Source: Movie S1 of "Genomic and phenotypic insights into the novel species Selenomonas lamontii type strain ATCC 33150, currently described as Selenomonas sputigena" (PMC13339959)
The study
The authors compare two strains long catalogued as Selenomonas sputigena, ATCC 35185 and ATCC 33150, by genome sequence and by growth, aggregation, biofilm formation, motility and acid tolerance. Selenomonas are anaerobic, crescent-shaped bacteria with a flagellar bundle on the concave side.

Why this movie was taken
It is the representative motility recording for ATCC 35185; a companion movie shows ATCC 33150. Cells were grown to mid-log phase, diluted to about 10^6 bacteria in 10 µl PBS (the results text says TYGVS broth) and filmed promptly. Single dark-field panel, 40× objective, no stain or fluorescent marker: bacteria appear bright on black. Such movies were used for automatic cell tracking; the authors subtracted the average velocity of cells carried passively by capillary flow. The printed clock runs from 0 to about 14.58 s. The scale bar reads 200 pixels; no micrometre scale is given. Many of the file's 864 frames are repeats (about 88 distinct).

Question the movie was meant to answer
Do the bacteria of this strain move under their own power in liquid, and how does any such movement compare with passive drift?

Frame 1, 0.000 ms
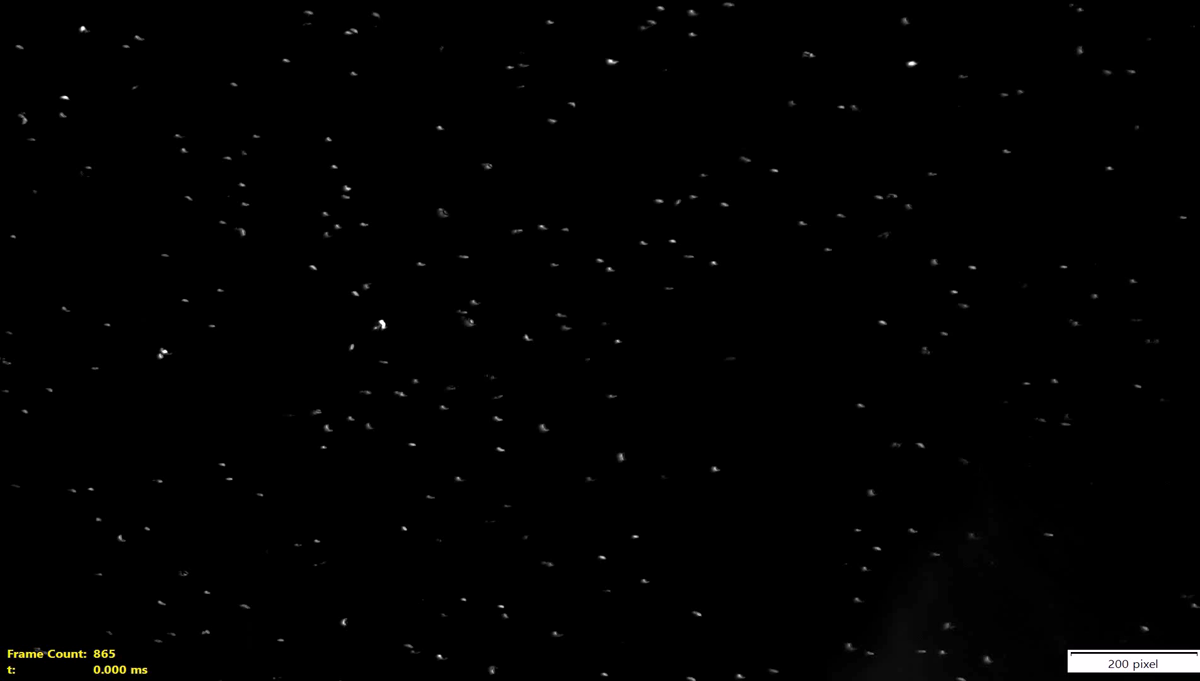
These are free-floating cells of *Selenomonas sputigena* ATCC 35185, an anaerobic, crescent-shaped oral bacterium, suspended in liquid at low density. In this genus, a bundle of flagella springs from the concave side of the cell. In flagellated bacteria generally, ion flow through the membrane turns a rotary motor at the base of each filament, and the rotating filaments push the body through a fluid so viscous at this scale that movement stops almost as soon as thrust does. Swimming therefore needs an energized membrane, which oxygen exposure or nutrient-free PBS could probably weaken during filming.

The cells are mostly single and well separated, so each can move with little hindrance from neighbours. Several bodies look short and bent, consistent with crescents, while the few brighter, compound spots may be touching cells or small aggregates. Blurred, ring-like cells lie out of focus, so the population occupies some depth. Flagella are not resolved. Many bodies are elongated in a similar direction, which could reflect shared alignment in a flow or smear from movement during exposure.

One instant cannot show who is swimming. The test is whether cells take individual paths, with differing speeds and turns, beyond the common drift imposed by capillary flow and the small jitter of Brownian motion.

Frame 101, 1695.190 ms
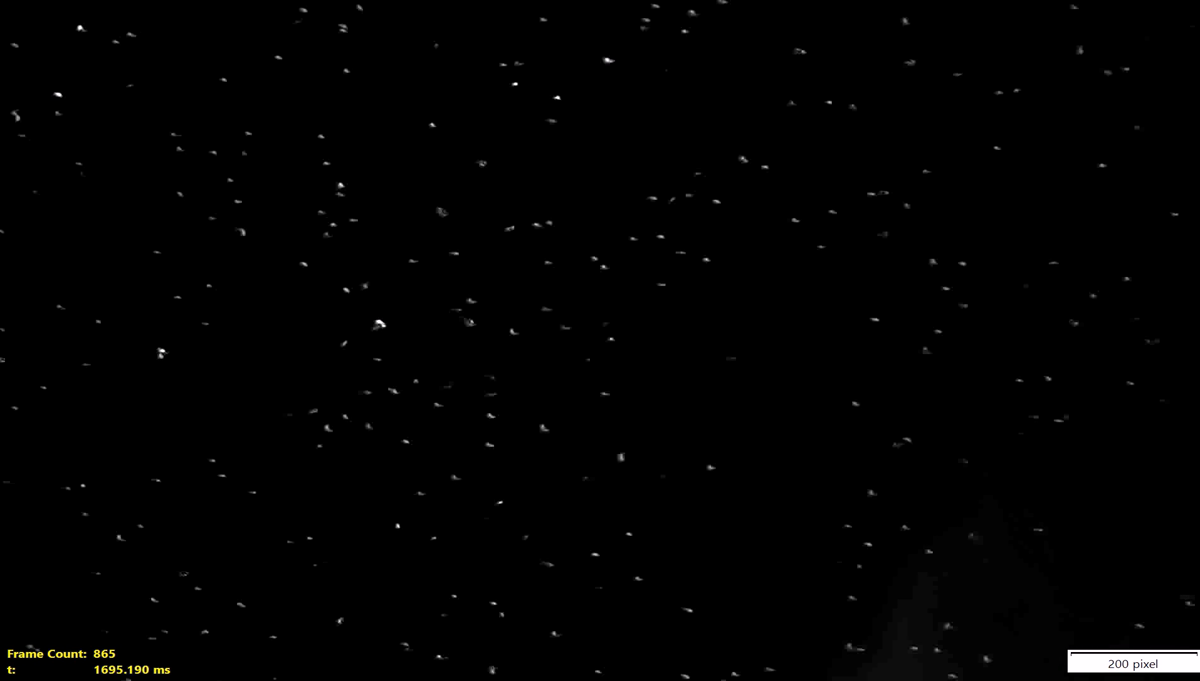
Over these 1.7 s most *S. sputigena* cells are being carried rather than visibly swimming. Neighbouring cells shift together in one direction at a nearly steady pace, by roughly one body length in total. Independent swimmers would scatter in direction, and flagellated bacteria elsewhere often cover many body lengths per second, so capillary flow is the simplest cause.

Other cells, including several blurred ones and the brightest compound spot, hardly move while cells near them drift past. They are probably stuck to glass or lie in slow fluid close to a surface. A few cells travel nearly twice as far as their neighbours along the same heading. Faster fluid at another depth could explain this, as could weak propulsion added to the flow; no clear turn or reversal separates the two. Two cells brighten as they move, probably by rolling or changing depth.

Such slow drift makes exposure smear an unlikely cause of the elongated outlines noted earlier; body shape or alignment in the flow fits better.

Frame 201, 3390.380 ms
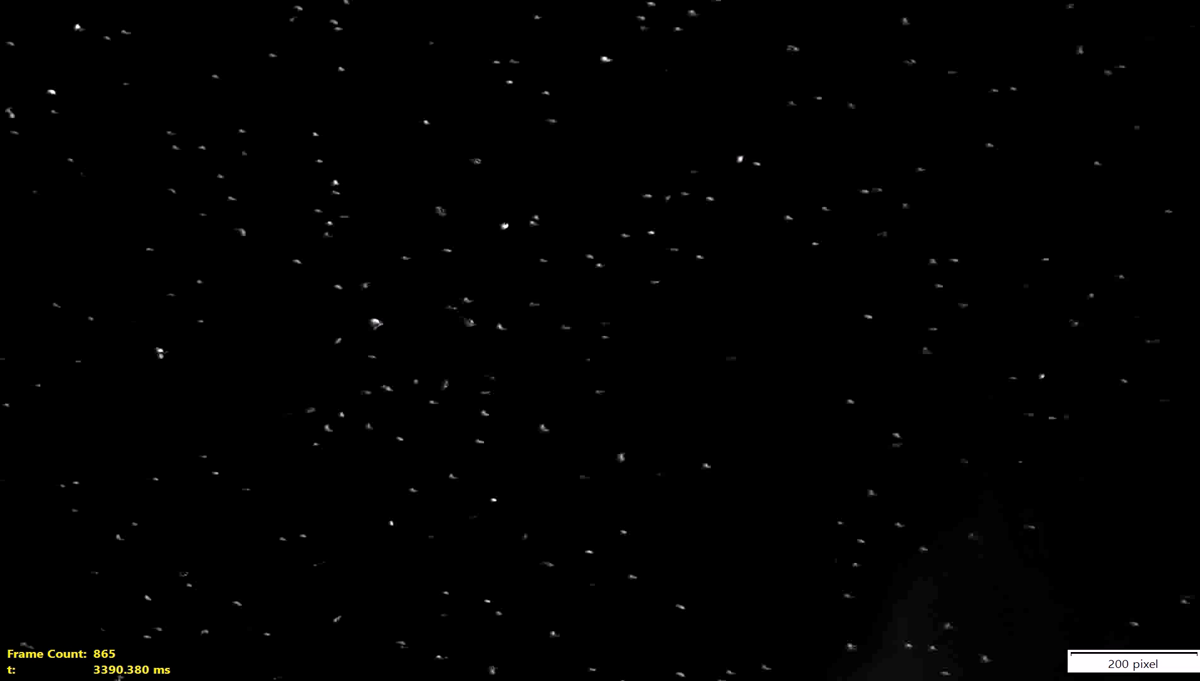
*S. sputigena* cells are still mostly carried by flow: free cells keep the same heading and nearly the same pace, again moving roughly one body length. The fastest cells go about twice as far, yet stay on that heading without turning back. Swimmers facing different ways should add to the drift in some cases and oppose it in others, so this one-sided spread favours fluid layers moving at different speeds over weak propulsion.

Stationary cells remain fixed while a drifting neighbour slides past, consistent with attachment or a slow layer near a surface. The brightest compound spot creeps along the flow and changes outline, so it is probably a slowly turning aggregate, not firmly stuck as I suggested.

Rotation is clearer than self-driven travel. One faint cell gradually swings from lying along the flow to across it, almost in place, and a two-part body becomes compact and bright, probably turning or shifting in depth. Shear or Brownian rotation could do this; weak flagellar torque remains possible.

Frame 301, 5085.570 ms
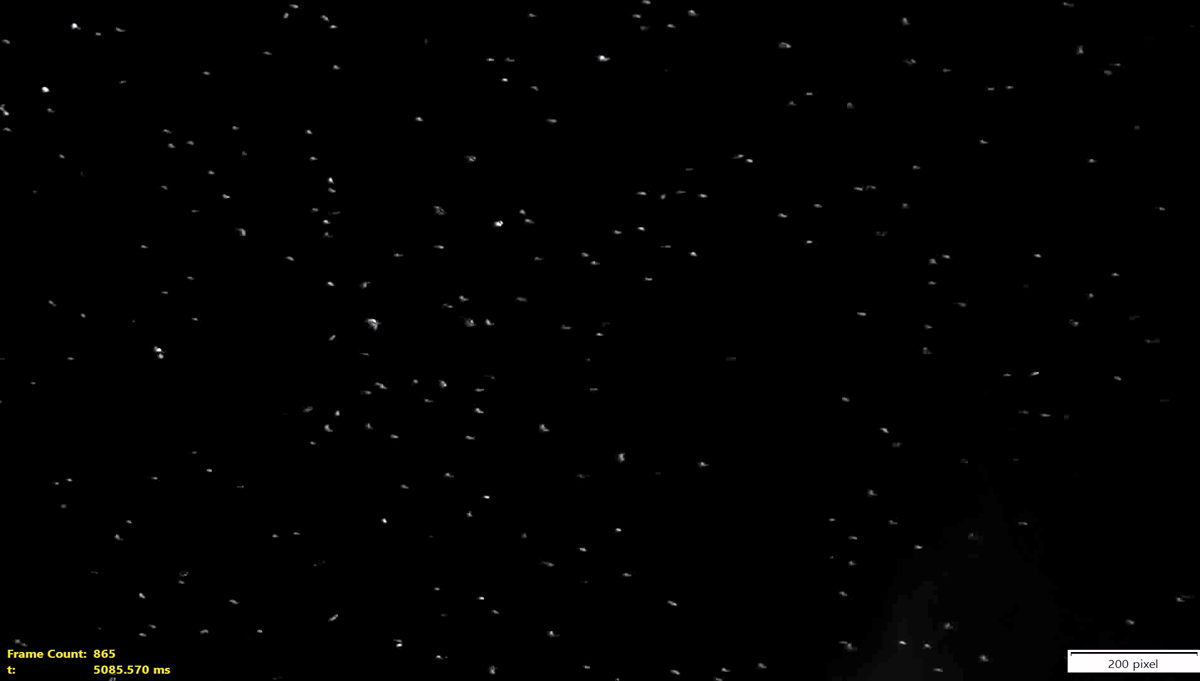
Flow is still doing most of the transport of *S. sputigena*: free cells advance steadily by about one body length on the shared heading, and I see no sprint, sharp turn or upstream run. Five seconds of such consistent movement makes vigorous swimming unlikely for most cells here, though weak propulsion could still hide within the drift.

Speed differences bring cells closer together. One faster cell closes nearly half its gap to a blurred, stationary cell, without touching it. Drift past slow or attached cells could create chances for aggregation, but no joining is visible.

Several cells change their scattering more than their position. One bright cell dims strongly while moving little, a faint drifting cell brightens, and a nearly stationary blurred body sharpens into a compact bright spot. In dark field, a curved cell rolling or shifting in depth would do this. Flagellar torque, shear and Brownian motion all remain possible causes. The large aggregate keeps creeping and changing outline, supporting slow turning.

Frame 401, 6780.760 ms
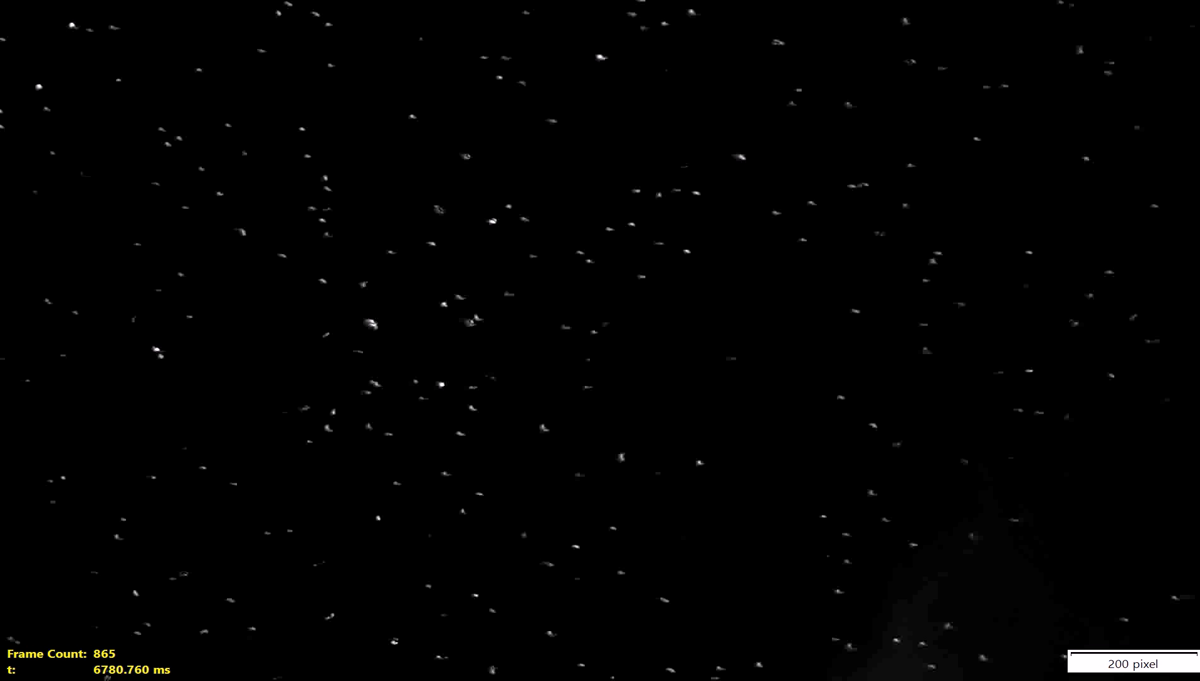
Flow still carries most *S. sputigena* cells: free bodies move about one body length on the same heading, the fastest about twice that, and none visibly turns back. Many blurred or bent cells stay put for the whole interval, so attachment or very slow near-surface fluid remains the best explanation for them.

These differences in speed now bring cells together. The drifting cell I followed earlier has reached the edge of the blurred, stationary cell, and elsewhere two neighbouring bodies have come to look like one elongated bright spot. Either pair could be touching or merely overlapping at different depths; only continued shared movement would support adhesion. Transport by flow, without active pursuit, is enough to explain both approaches.

One nearly stationary cell brightens midway and stays compact and bright, while a slowly drifting cell brightens only near the end. Both probably rolled or changed depth. Such lasting, isolated changes do not show the repeated rotation expected from steady flagellar drive, although fast rotation could escape this sampling.

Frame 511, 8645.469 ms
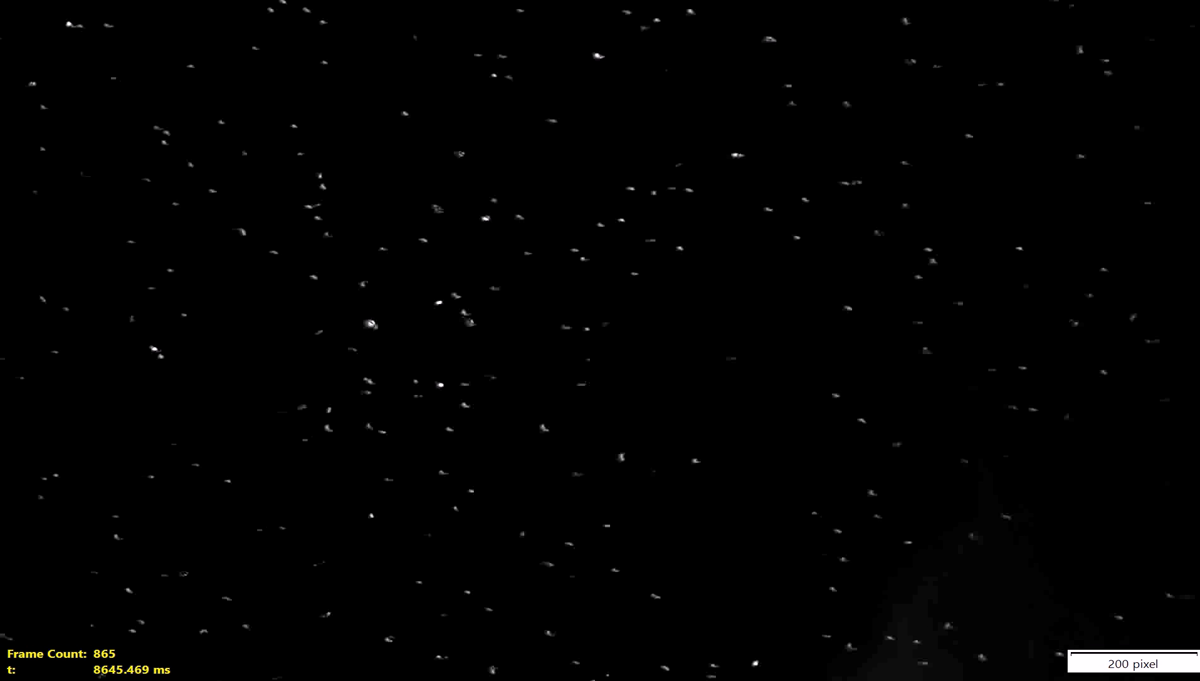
Flow still carries the free *S. sputigena* cells along the shared heading at an almost unchanged pace, and no cell clearly turns back or sprints. Most stationary bodies also hold their places, but the split between drifting and resting cells is not fixed. The cell that swung upright and became bright now slides only about a tenth of a body length in the whole interval, much less than earlier, so it is probably settling onto a surface or being caught by it.

One of the close approaches now resolves against adhesion. The drifting cell that had reached the blurred, stationary cell moves steadily across its edge and ends up on the downstream side, without visibly slowing or dragging its neighbour along. The two were probably at different depths, or touched too weakly to bind.

The brightest compound body changes from an elongated, two-part shape to a more compact ring with a short tail while hardly moving. An aggregate rotating or tilting through focus would do this, and its fading creep fits a body coming to rest, perhaps tethered at one point. Several drifting cells brighten or dim without changing course, so their reorientation still shows no link to propulsion.

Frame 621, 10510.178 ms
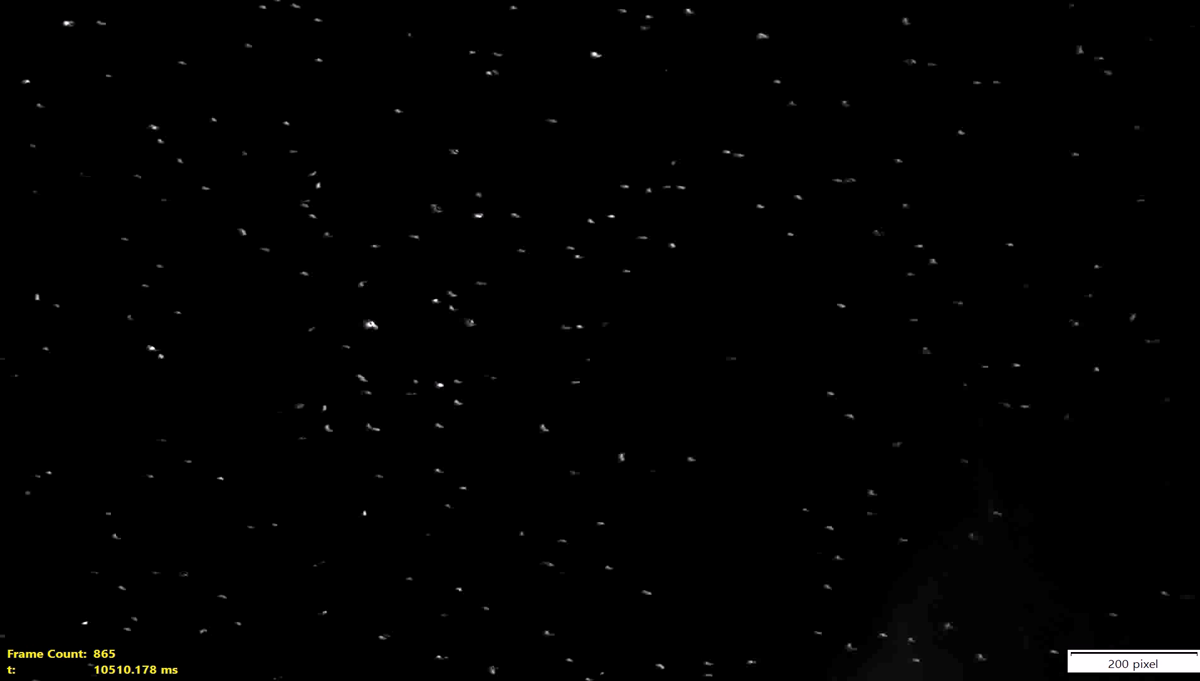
Capillary flow still carries the free *S. sputigena* cells on their shared heading, by about a body length, and I see no turn-back or sprint, so powered swimming remains undetected. A few slow drifters have now come to rest among the stationary cells: the cell that turned bright and compact has stopped, and another single cell that had slid about one body length since the start stops too. Each slows and then holds its place, as expected if cells in slow fluid settle and attach or are held at a surface.

Encounters between cells continue without evident adhesion. The cell that crossed the blurred, stationary body now moves clear of it, roughly doubling the gap. Elsewhere one elongated bright spot resolves into two bodies as one drifts farther than the other, so they were probably overlapping or only loosely touching. Meanwhile, another drifting cell reaches a stationary neighbour until their outlines nearly merge; whether it stops there or slides past will test for binding.

The brightest compound body keeps its ring with a tail and turns only slightly further, almost in place. Its rotation and its creep are fading together, which favours an aggregate settling or catching on a surface over steady rolling in the flow.

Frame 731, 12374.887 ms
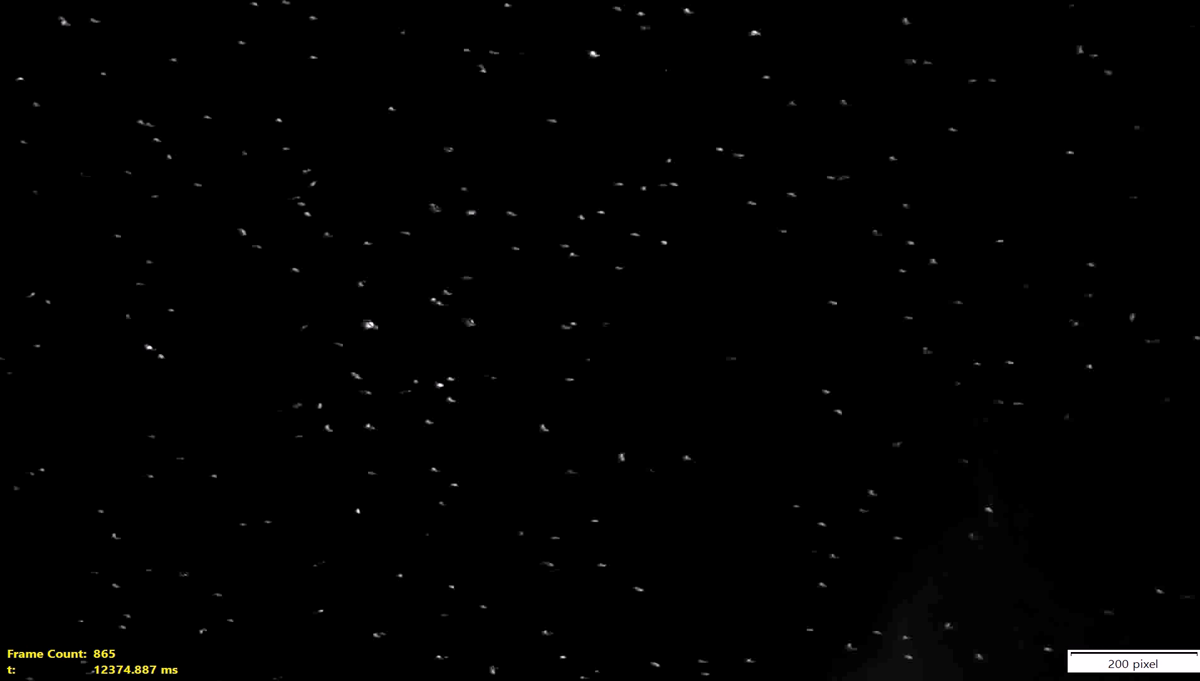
Capillary flow remains the main carrier of *S. sputigena*: free cells move roughly another body length on the same heading, a few go nearly twice as far, and none visibly reverses or sprints. Twelve seconds without individual headings leaves little room for vigorous swimming in these cells, although weak thrust is not excluded. The cells that recently came to rest stay fixed, which fits attachment better than a pause in swimming.

Adhesion between cells is still untested. One close pair, probably the encounter left open before, condenses into a single compact outline near the stationary member, which fits either binding or a cell passing over its neighbour. Conversely, a bright drifting body dims and becomes two-part from midway, still moving with the flow. It could be two overlapping cells separating, or one crescent rolling so that its ends scatter separately.

The brightest body keeps its ring and short tail, shifting by about a tenth of a body length and barely turning. Its early turning has therefore nearly stopped, as for an aggregate now held at a surface; small changes in the ring need only slight tilting.

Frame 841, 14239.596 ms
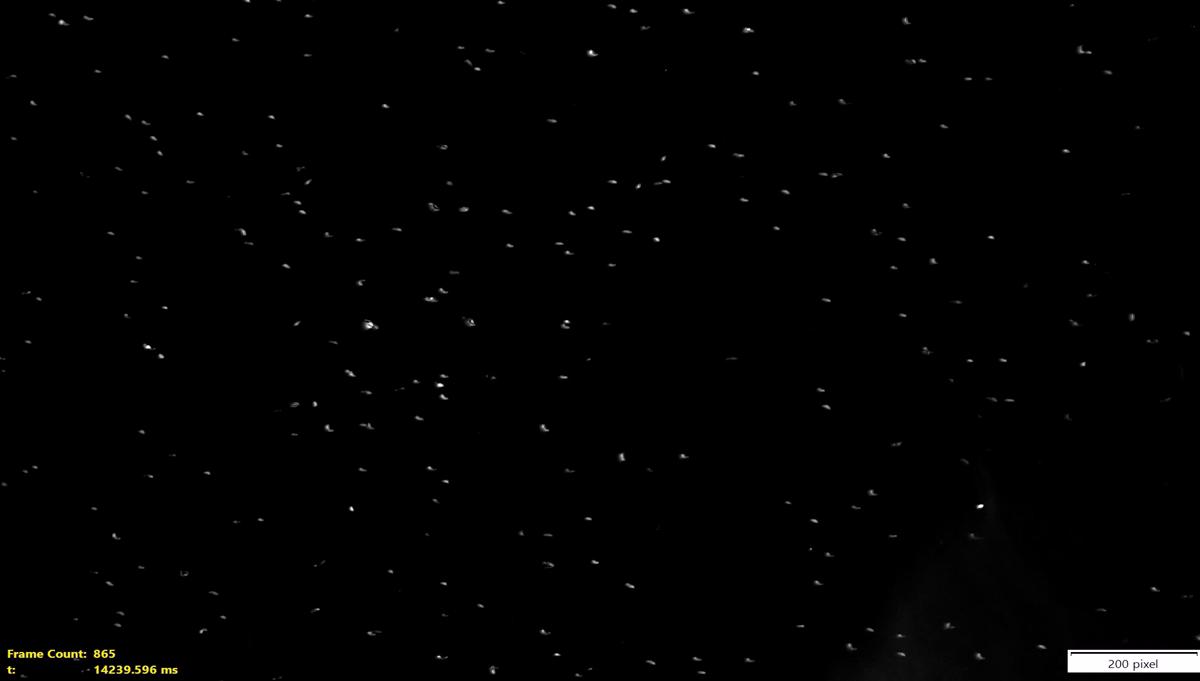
Capillary flow carries free *S. sputigena* cells to the end of the recording: they again move about one body length on the shared heading, roughly half a body length per second, with no visible reversal or sprint. Thrust well above that pace would have shown as individual paths, so most of these cells are probably swimming weakly or not at all. This same strain has been filmed tumbling in many directions while attached to saliva-coated hydroxyapatite (PMC10202936), so idle motors or energy loss in oxygen or PBS are more likely than a permanent inability to move, though the movie cannot choose between them.

Two close encounters argue against firm adhesion. In each, a drifting cell merges with a stationary or slower neighbour into one bright spot for about 1 to 1.5 s, then emerges on the downstream side, leaving a dimmer two-part outline. Passing at different depths fits best. A third drifting cell has just reached its stationary neighbour, leaving binding open there.

One isolated drifting cell brightens and becomes compact, then stretches again along a different axis, without leaving its course, probably by rolling or changing depth. The brightest aggregate stays in place with its ring and tail and no longer turns visibly.

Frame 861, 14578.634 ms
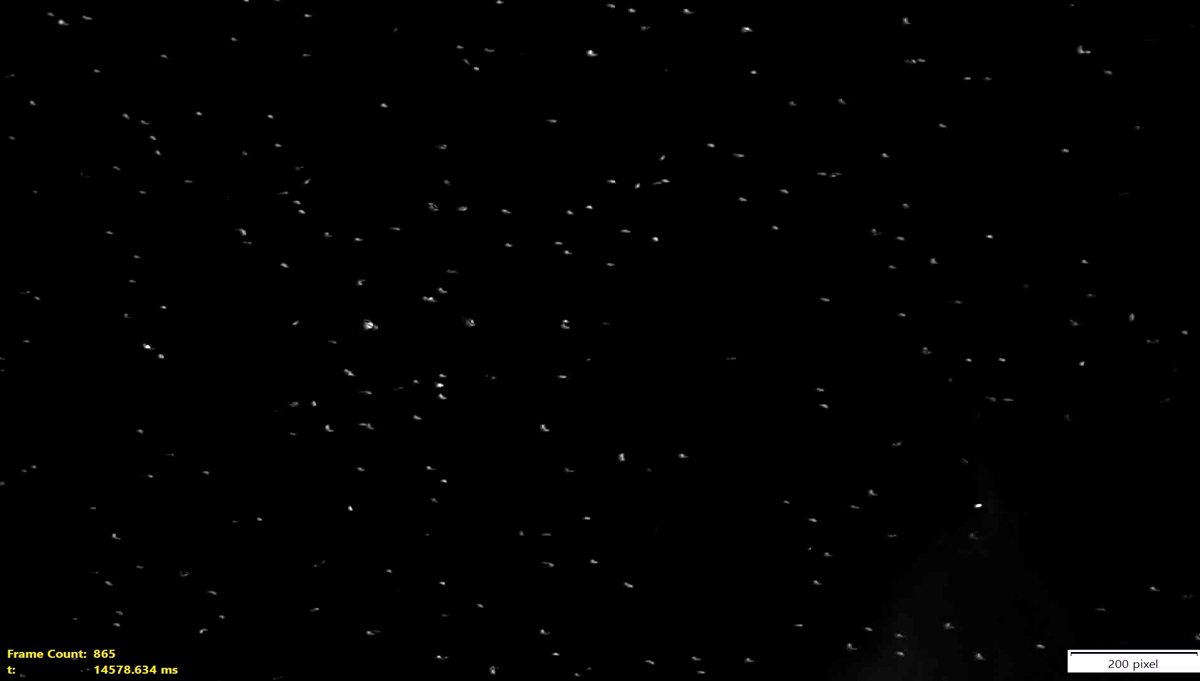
Over this last third of a second, flow is still the only clear transport of *S. sputigena*: free cells slip a small fraction of a body length along the shared heading, while the attached or slow near-surface cells and the brightest aggregate hold their places. Nothing sprints or turns. A vigorously swimming bacterium could cover several body lengths even in this short time, so the lack of any such jump agrees with the steady drift seen throughout.

The bright isolated cell keeps to its course and looks slightly more elongated, with its long axis tilted away from its direction of travel. A small roll, driven by shear or Brownian motion, would explain this; a cell pushing itself along its own axis would not be expected to hold the common heading.

For these cells, then, the movie shows drift and passive-looking reorientation, without demonstrating powered swimming. Drifting paths are straight to within a few hundredths of a body length sideways, no more jitter than for resting cells. Only thrust too weak to bend a path, or aligned with the flow, could hide in that; idle flagella cannot be told from absent ones.

